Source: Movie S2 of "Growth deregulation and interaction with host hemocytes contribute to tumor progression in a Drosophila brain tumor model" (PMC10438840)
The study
The authors overexpress an active form of Notch (NΔecd) in larval neural stem cell lineages, which gives tumours that can be transplanted into the abdomen of adult flies. They study the tumour cells and their relation to the host's blood cells (haemocytes).

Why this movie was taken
It is the control in a live coculture assay outside the fly. Cells from a grh-ts>NΔecd allograft tumour (magenta; probably the nuclear red marker RedStinger, though the caption does not name it) were mixed with naïve haemocytes bled from adult hmlΔ>GFP+lacZ flies (green, GFP; no gene knocked down). The same field is shown twice: top, fluorescence over brightfield to show cell shape; bottom, fluorescence only. Confocal imaging, one frame every 3 min; the printed clock runs from 0 to 357 min. Scale bar 25 µm. Some cells in brightfield carry neither label strongly and are not identified.

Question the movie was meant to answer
How do control haemocytes behave when they and tumour cells meet in culture?

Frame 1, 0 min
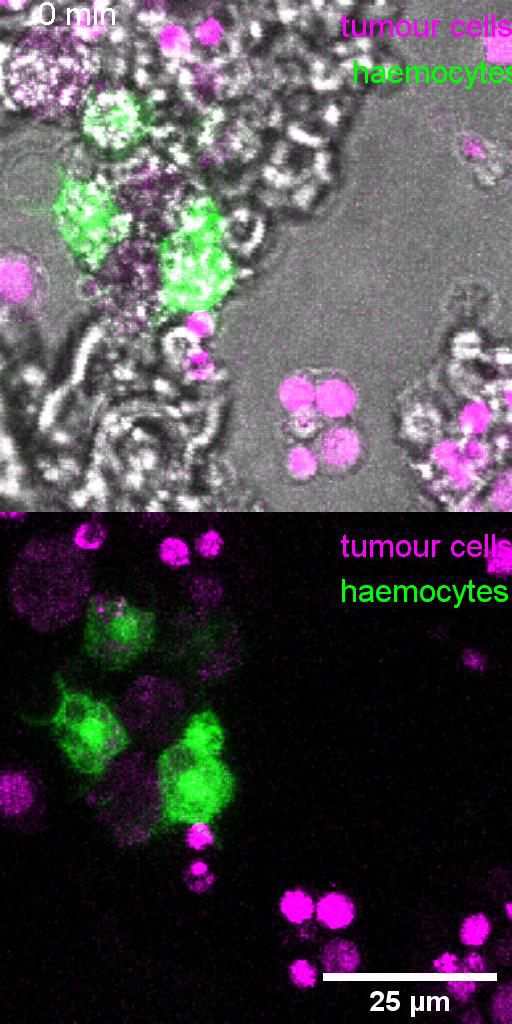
Adult haemocytes expressing GFP under hml control, mostly plasmatocytes, share a dish with cells from a Notch-driven neural stem cell tumour. Plasmatocytes are the fly's macrophages: in other work they crawl with actin-rich protrusions, recognise dying cells through receptors such as Draper, and engulf and digest them in phagosomes. The coculture removes host tissues and circulation, so it tests what unmodified haemocytes do on direct contact: ignore tumour cells, adhere, engulf them, or take up only dead ones.

At the start, three or four haemocytes about 10 µm across sit in and beside a cell clump. GFP fills their cytoplasm, and dark round gaps suggest vacuoles. One extends thin processes, so it is probably alive and probing its surroundings. The largest already abuts a small, bright tumour body, next to a cell whose marker has split into a dense bead and a dim remainder. This looks like a condensed, dying nucleus, so the first available target may be a corpse. Specks of tumour marker over another haemocyte could be earlier meals or overlap. By contrast, a nearby group of tumour cells has smooth, round, roughly 5 µm nuclei and no haemocyte contact. Large, granular, weakly labelled cells between the haemocytes remain unidentified. No engulfment can be claimed yet.

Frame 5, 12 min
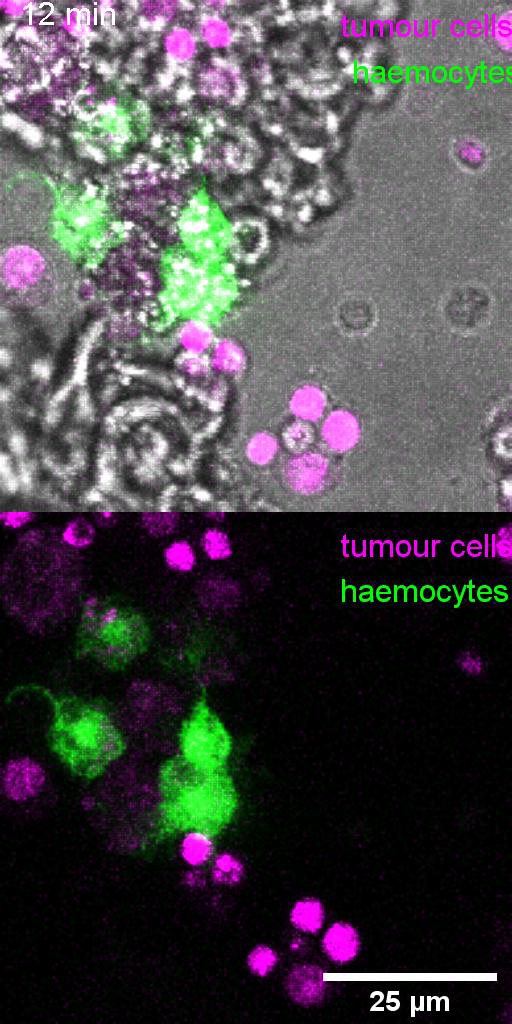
The haemocytes are actively probing and holding contact, but have not yet engulfed a tumour cell. The largest keeps its grip on the same tumour body for all 12 min, and its first advance is reversible: by 3 min GFP lies over roughly half of the body and fine GFP-filled processes flank it, then the overlap shrinks back to the interface by 12 min. This fits a membrane cup that is tried and partly withdrawn, although a small focal shift could contribute. So attachment comes before any uptake here. The neighbouring cell with fragmented marker shifts aside, still in clumps, keeping the dying-cell reading plausible.

The haemocyte beside it lengthens a thin process to about 8 µm, curving along a pale, unlabelled round body. Actin probably drives this, though only cytoplasmic GFP is visible. The smaller GFP-positive cell or lobe above the largest haemocyte also grows a pointed tip, which meets a faint GFP patch that has been above it since the start. Tumour specks stay with the upper haemocyte throughout, which favours earlier meals over chance overlap.

The free tumour group loosens and rotates, probably passively, with smooth nuclei and no haemocyte contact.

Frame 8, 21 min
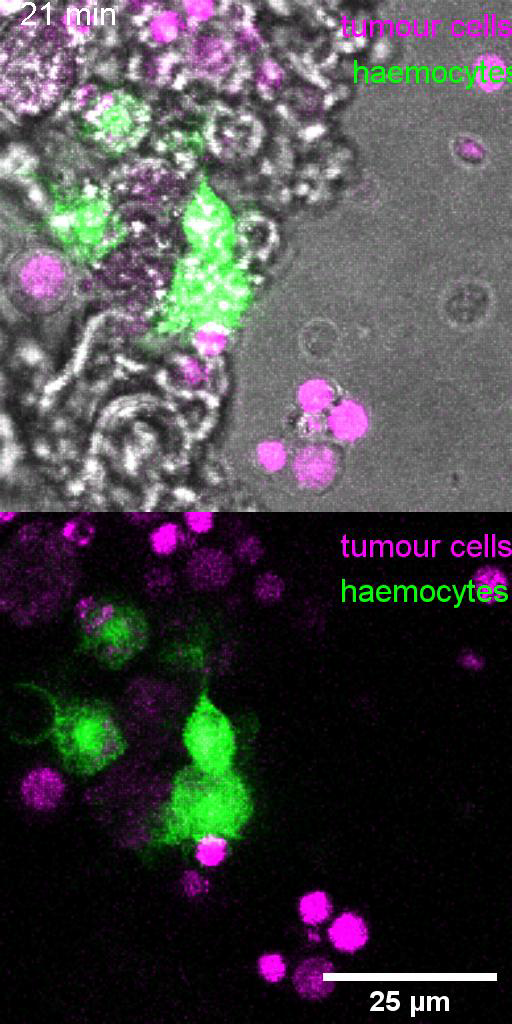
The largest haemocyte has begun a thin phagocytic cup around its target, though uptake is incomplete. GFP over the near side rises again at 15 min and then holds, and a faint GFP loop bows around the far side at 15 and 18 min and lines both flanks at 21 min. That rim is two to four times brighter than the signal around untouched tumour nuclei, so a fine lamella is already reaching past the body while most of its surface still looks bare. Body and lower margin have shifted about 2 µm together, so the bond is firm. The margin also spreads as a ragged, lamella-like skirt, consistent with actin-driven protrusion.

The adjacent fragmented tumour body shrinks by 15 min, is a speck by 18 min and is gone by 21 min, while the dimmer one beside it persists. No matching signal appears inside the haemocyte, so breakup, marker loss or movement out of the focal plane are likelier than engulfment.

The neighbouring haemocyte's process now has two faint arms curving around the unlabelled round body. This could be an early cup, and suggests that its target need not carry tumour marker. The upper haemocyte keeps its specks, while the free smooth-nucleated tumour group remains untouched.

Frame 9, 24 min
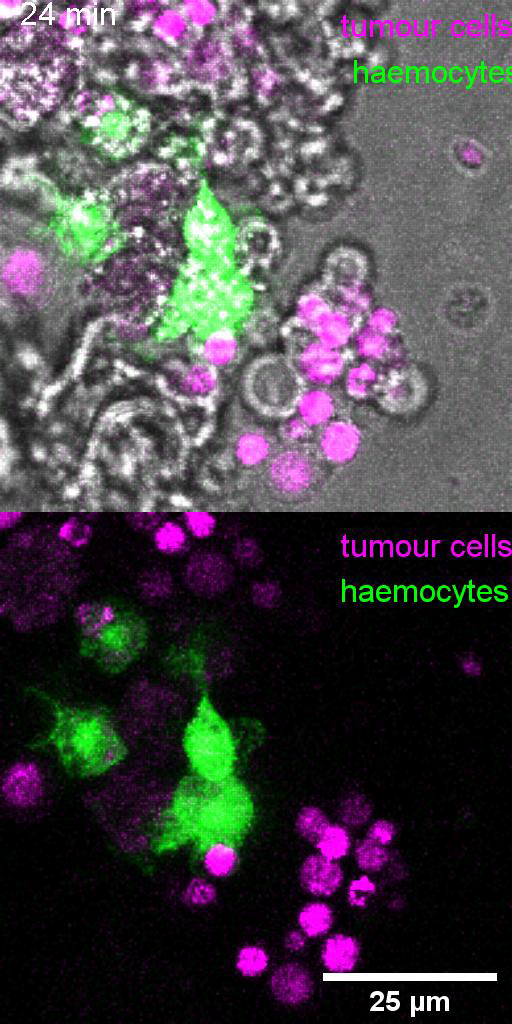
The tumour targets available to the haemocytes have just increased through drift, not haemocyte action. A clump of about seven labelled tumour cells with unlabelled round cells arrives within 3 min and settles against the free group, which shifts. Most of its nuclei are smooth. One has split, clumped marker and may be dying, though motion during scanning could also break up its image. No haemocyte touches the clump yet.

The largest haemocyte keeps its target and its thin cup. Body and haemocyte margin move together again, by nearly 2 µm. Dense GFP still covers only the near side, but the faint lamella now follows about four-fifths of the far side, so the cup edge is creeping round ahead of the cell body. Its ragged skirt consolidates into a denser lobe beside the target, probably as actin protrusions are remodelled.

The neighbouring haemocyte replaces its curved arms with straighter, spiky processes, so my early-cup reading there now looks wrong, or that attempt failed. A fainter GFP rim sharpens over an unlabelled round cell beside the upper lobe, possibly a thin lamella.

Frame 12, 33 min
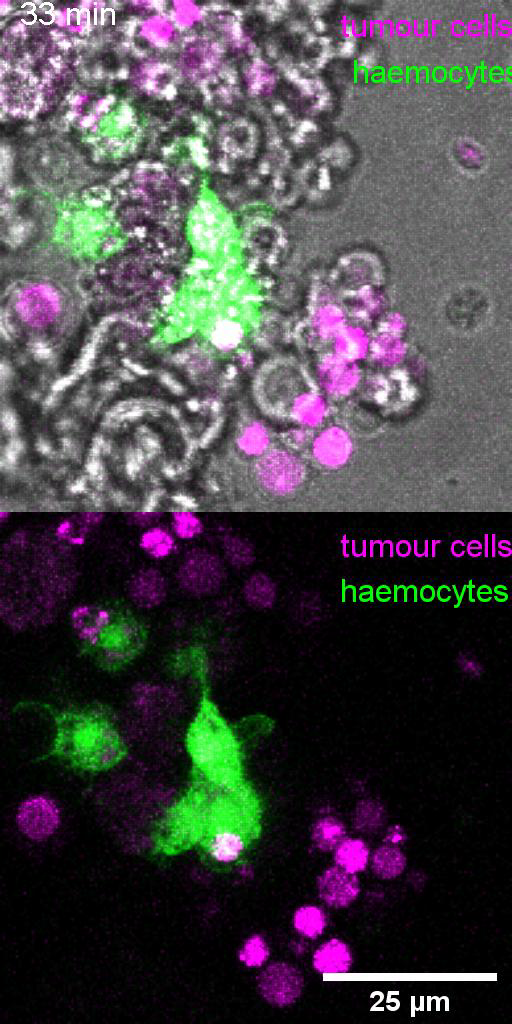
The largest haemocyte now appears to engulf its tumour target, the first probable uptake here. After more than 20 min of holding within a thin lamella, the decisive step is quick: the body still protrudes at 27 min with only that faint rim around its far side, then at 30 min the rim is about four times brighter and GFP over the body has tripled, and at 33 min the body lies inside the haemocyte's margin. The body moves inward by about 2.5 µm while thicker cytoplasm follows the cup edge past it, as expected when an actin-driven cup extends and closes. A sealed phagosome is likely but unproven, since cytoplasm above or below could look similar. Its marker stays bright, so digestion is not yet evident, and whether the target was alive at capture remains unknown.

The upper lobe's faint rim beside the unlabelled cell becomes a clearer curved extension. In the untouched clump, the split nucleus stays split to 30 min, making motion blur unlikely, then is lost from view by 33 min without haemocyte contact.

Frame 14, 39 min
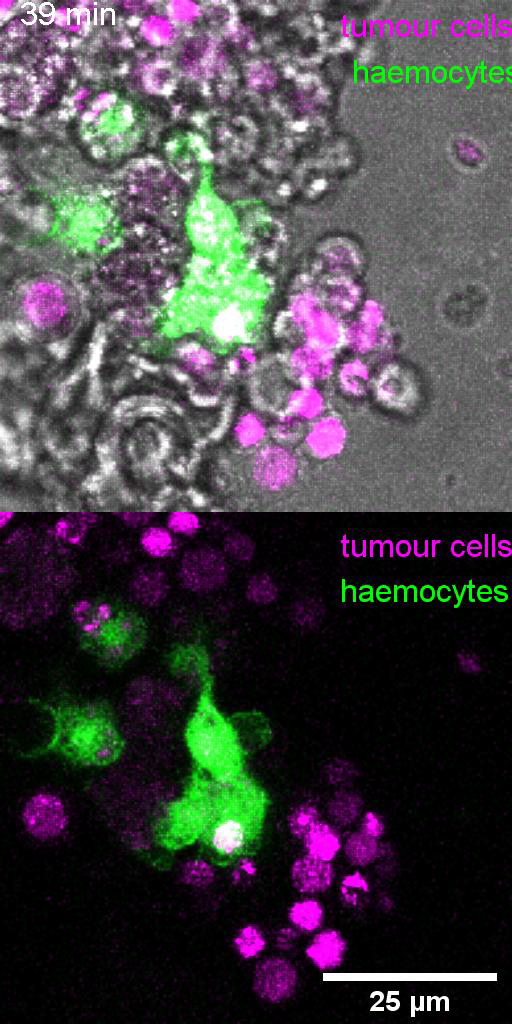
The largest haemocyte holds its probable meal internally: the tumour body stays within the cell for 6 min, is increasingly overlain by GFP with a GFP rim beyond it, and ends about 1.5 µm deeper. This strengthens the case for engulfment over a passing overlap, although closure in depth is unproven. The marker remains bright, so there is no sign yet of degradation.

Elsewhere the haemocytes are shaping cups around unlabelled targets. The upper lobe's curved extension becomes an almost closed GFP loop, roughly 5 µm across, beside an unlabelled round cell. The haemocyte to its left again extends two thin arms around a dark, round space, so I dismissed its early cup too readily at 24 min. Both probably reflect actin-driven membrane wrapping, with uptake unproven.

Two tumour bodies appear just below the largest haemocyte at 36 min, one fragmented and then shrinking to specks; they may be the earlier debris returning to focus. In the untouched clump, the split nucleus comes back into view at 36 min and shows a bright crescent by 39 min, so it had left the focal plane rather than broken up. Clumped chromatin there would suggest a dying cell that no haemocyte has touched.

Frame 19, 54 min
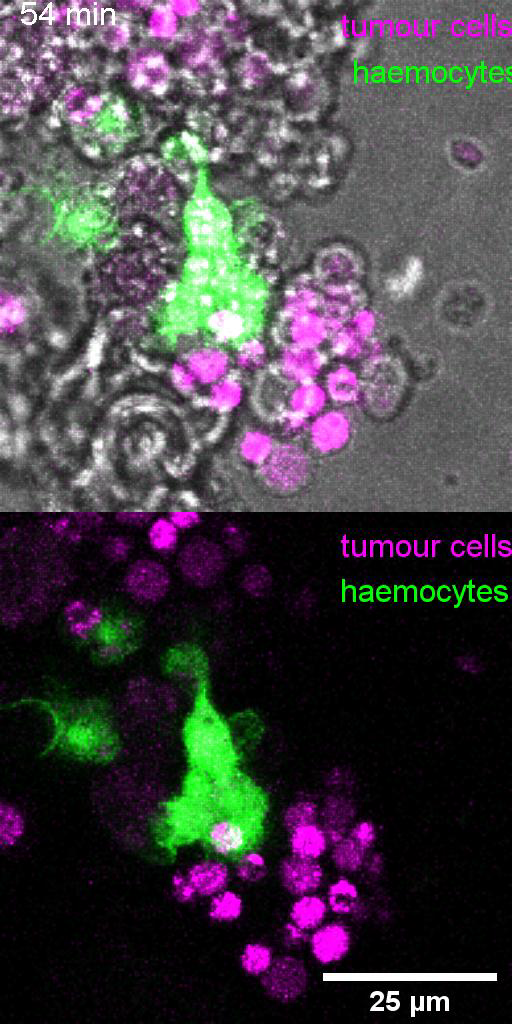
The largest haemocyte keeps its probable meal in the same place, inside its lower margin, for another 15 min, which favours stable internalisation over a passing overlap. By 54 min the GFP lying over it is beginning to thin unevenly, which makes it look mottled, but the tumour marker itself is no weaker. A GFP-poor seam now sets the rounded part holding the meal apart from the lobes beside and above it, so what I call the largest haemocyte may be two or three haemocytes pressed together.

Holding one meal has not led to a second uptake. Several tumour bodies now lie against or just below the haemocyte's margin, some clumped, but they brighten and fade between frames, so they are probably moving through focus. No GFP cup forms around them, so proximity alone does not trigger engulfment here.

The neighbouring haemocyte still wraps its unlabelled target: a curved process at least 9 µm long sweeps along it from 51 min, with a second arm on the other side at 54 min. The upper lobe's loop also persists, so neither attempt has visibly progressed to uptake.

At the upper haemocyte, the specks now resolve into a clumped, round body largely beside the GFP, weakening my earlier-meal reading. The crescent-bearing nucleus in the clump remains abnormal and untouched.

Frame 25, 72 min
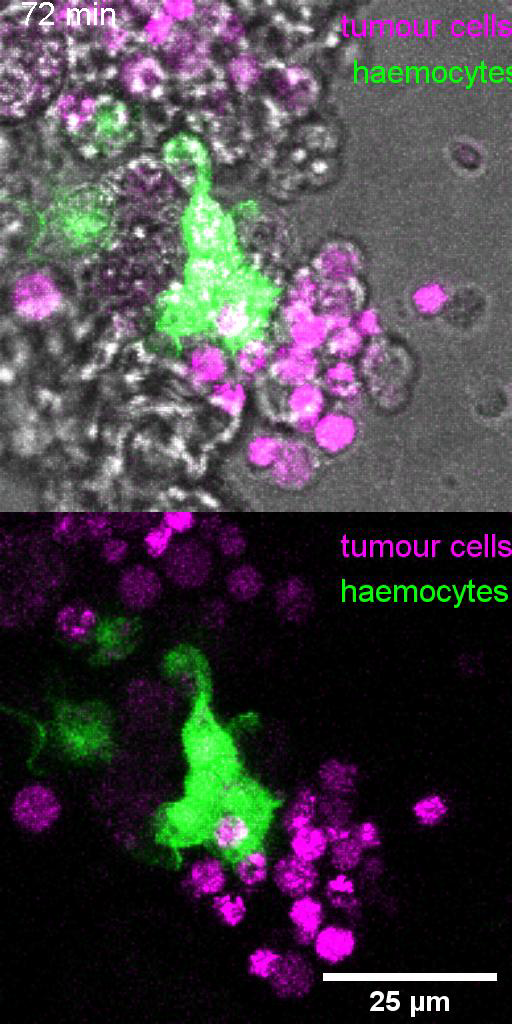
The largest haemocyte's meal is becoming a GFP-free compartment rather than being visibly digested. GFP over the tumour body falls by about a third between 54 and 72 min while the cytoplasm around it brightens, and from about 66 min a dark patch roughly 4 µm across opens there. The tumour marker does not fade over the same period. A sealed phagosome excludes cytoplasmic GFP, so this supports internalisation; the vacuole rounding up or settling into the focal plane could each reveal it.

The same haemocyte still explores: its side margin sharpens into a point toward the tumour clump. The hooked GFP head on the stalk of its upper lobe, once a faint patch, is now bright, and a faintly marked body begins to show in its hollow. It may be a separate haemocyte coming into focus. Meanwhile the faint loop at the flank shortens to a stub, so that wrapping attempt seems to have been abandoned. The neighbouring haemocyte keeps its curved process but dims, perhaps leaving focus.

Below the largest haemocyte, one untouched tumour body becomes jagged and clumped, consistent with death without engulfment. Another with clumped marker touches the margin, but no closed GFP rim encloses it. A smooth tumour nucleus and a loose bright body arrive by drift; neither is captured.

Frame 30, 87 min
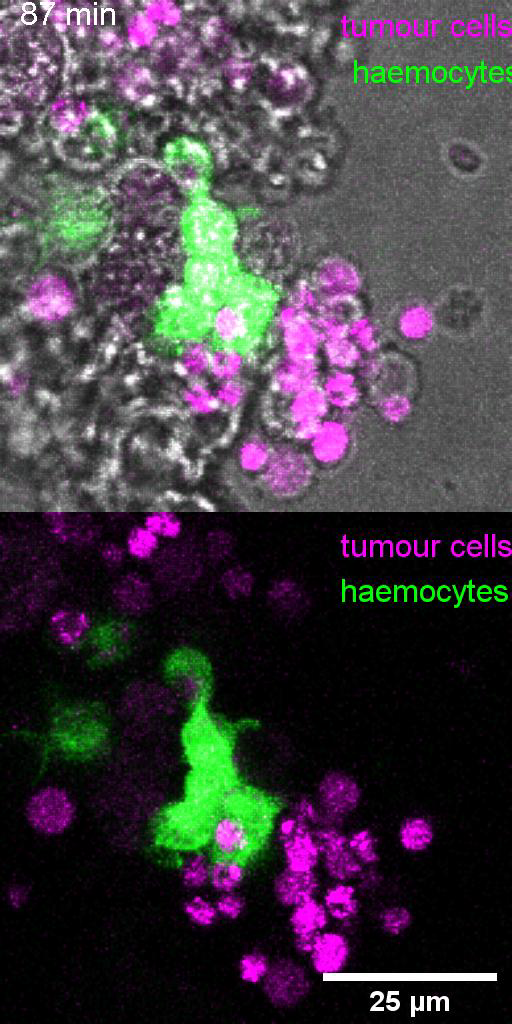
The largest haemocyte keeps its first meal and is probably working on two more contacts, without completing a second uptake. The enclosed tumour body stays in place with its marker undiminished about 50 min after enclosure, while GFP over it keeps falling, to roughly half the level of the surrounding cytoplasm. That clearing fits a phagosome that excludes cytoplasm, with no sign of digestion.

At the lower margin, the tumour body with clumped marker stays attached throughout, and GFP now overlaps more of its near side. This resembles the holding stage before the first uptake and could be a partial cup, but its far side is open. Smaller, fragmented bodies gather below it, suggesting dying cells or debris.

The upper lobe's hook rounds into a head curving around a faintly marked body, possibly another wrapping attempt. The flank stub lengthens again into a thin process along the unlabelled cell, consistent with repeated probing. The lateral point remains directed at the tumour clump, without visible capture.

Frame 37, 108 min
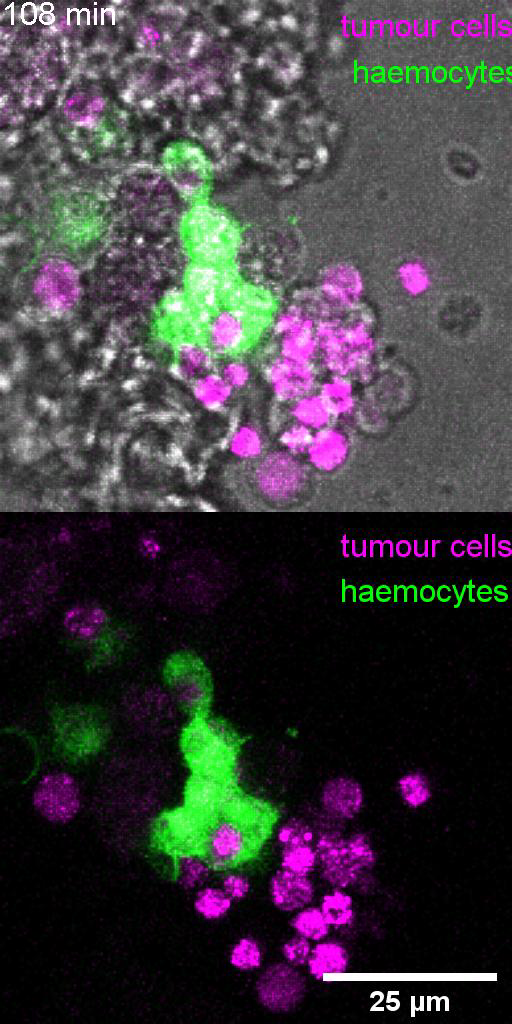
The largest haemocyte makes its closest approach yet to a second uptake, but the outcome is unresolved. The clumped tumour body it has held since 72 min gains more GFP overlap by 93 min, and at 96 min a GFP rim runs almost all the way round it, as expected for a nearly closed phagocytic cup. At 99 min the body looks smaller and GFP lies over part of it; by 102 min only a trace of marker remains between the margin and the first meal, and from 105 min the body is gone. No second labelled body appears inside, so it may have been taken up out of focus, broken up or slipped free. Rapid digestion is unlikely, because the first meal still carries marker after about 75 min inside, now in a GFP-poor space about 5 µm across.

The haemocyte keeps probing: its flank process arches over the unlabelled cell, then retracts to a stub by 108 min. A GFP spot stays beyond it, either a shed fragment or a tip joined out of plane. A new thin process drops beside the dim tumour body below.

In the untouched clump, several nuclei look beaded or jagged, suggesting that tumour cells are dying without engulfment.

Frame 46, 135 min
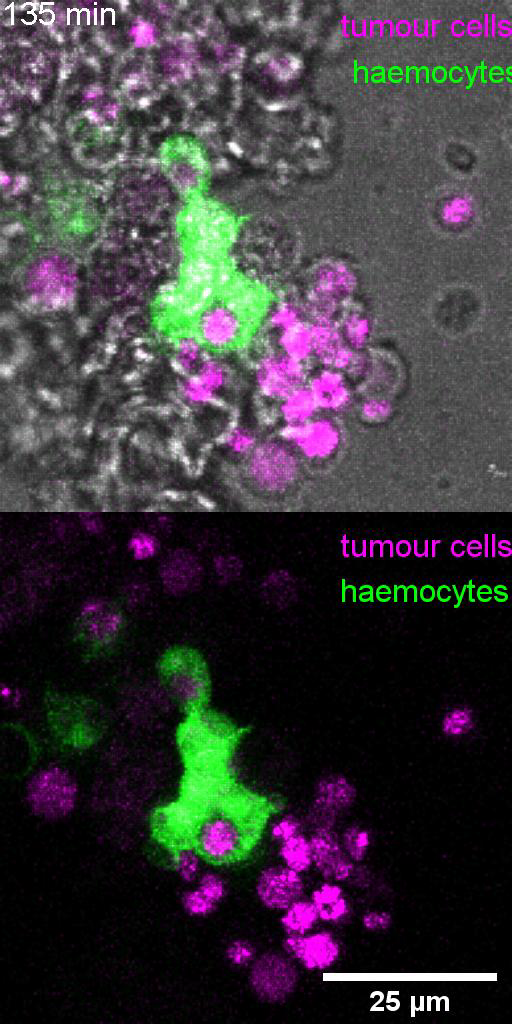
The largest haemocyte keeps its one meal and makes no visible second capture. No other labelled body has surfaced inside it 30 min after the attached tumour body vanished, but because a cup had almost closed around that body, loss, breakup and uptake out of the focal plane all remain possible. The first meal still carries marker after about 100 min. The meal itself stays about 5 µm across, while the GFP-free space around it widens from about 5 to 6 µm between 102 and 126 min, so a dark gap now separates it from the cytoplasm on every side. A phagosome larger than its cargo fits this best; degradation is still not evident.

Its flank process lengthens again by 114 min, bends over the unlabelled cell, then shortens. The side facing the clump repeatedly sharpens and rounds, and ends as a point almost touching clumped tumour bodies. This fits actin-driven probing that has not become a cup.

The upper haemocyte's GFP, previously beside a clumped tumour body, now overlaps and partly rims it. That suggests early wrapping, although its dim signal makes overlap in depth possible. The isolated tumour body simply drifts away, untouched.

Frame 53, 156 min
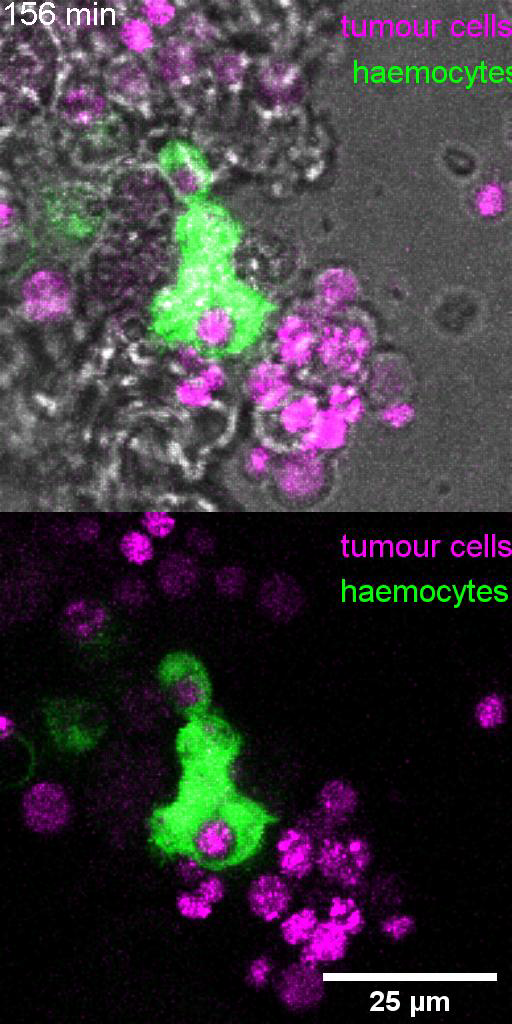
The largest haemocyte keeps testing the tumour clump without capturing from it. Its side point lengthens at 138 min, rounds by 141, and by 153 stretches into a thin process several micrometres long beside the clump, then shortens within 3 min. Such rapid cycles fit actin-driven probing that fails to establish firm adhesion, and the nearest tumour bodies shift away as the clump rearranges.

The first meal still carries mottled tumour marker about two hours after enclosure, centred in a GFP-free space about 6 µm wide with a continuous GFP rim, as expected for a phagosome that excludes cytoplasmic GFP; marker loss is still not evident. In the upper lobe, the hooked head now has GFP on about three-quarters of the way round its faintly marked body, whose signal is slowly rising, so it may be enclosed or coming into focus.

The upper haemocyte is probably wrapping its clumped tumour body too. Most of its dim GFP lies to one side, but a thin rim appears at 144 min and spans more than half of the body by 156 min, strengthening the wrapping reading. Clumped bodies below the largest haemocyte stay uncaptured, and fragmented nuclei in the clump sit alongside a smooth one, suggesting that tumour cells deteriorate unevenly without being engulfed.

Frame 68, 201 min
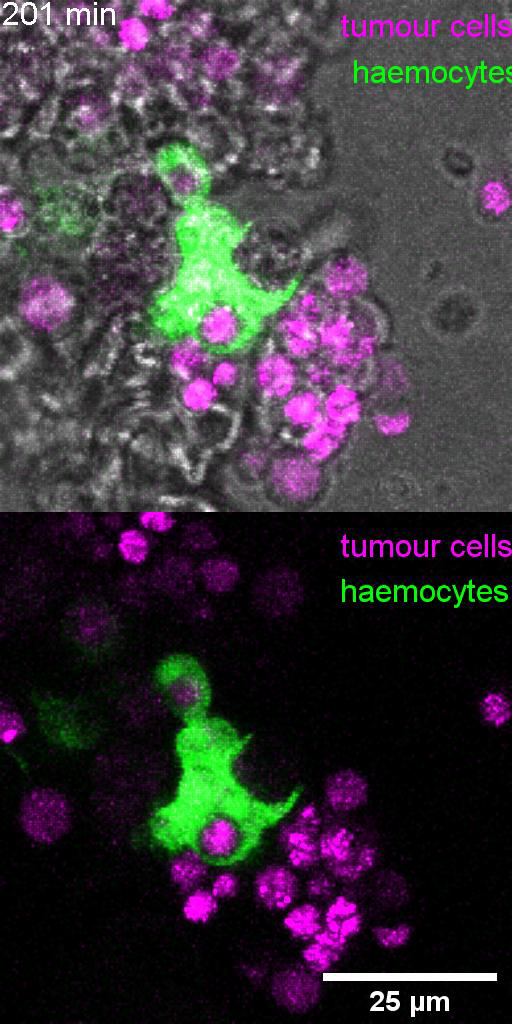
A second haemocyte now appears to enclose tumour material. The upper haemocyte's thin GFP rim extends to nearly the whole circumference of its clumped tumour body by about 180 min and stays there to 201 min, with little GFP over the body itself. This looks like a phagosome, but the cell is dim and near the edge of focus, so uptake may have been earlier and only now be in view.

The largest haemocyte works mainly along the unlabelled granular cell at its flank. Its upper flank spike and lower side point come and go; the side point stretches at 174 min, is blunt at 192 and reaches roughly 7 µm by 201 min, running between the unlabelled cell and the clump. With the spike and the concave margin between them it partly embraces that cell. Actin-driven extension could be opening a wide cup, but the gap is large and earlier attempts retracted, so the point I tied to clump probing may serve this cell as well.

The first meal keeps its marker about 168 min after enclosure. Its GFP-free space widens to nearly 7 µm by 174 min and then holds, which favours a stable phagosome.

A dim tumour body touches the lower margin from about 180 min, but no GFP cup encloses it. In the clump, nuclei remain beaded and broken without engulfment.

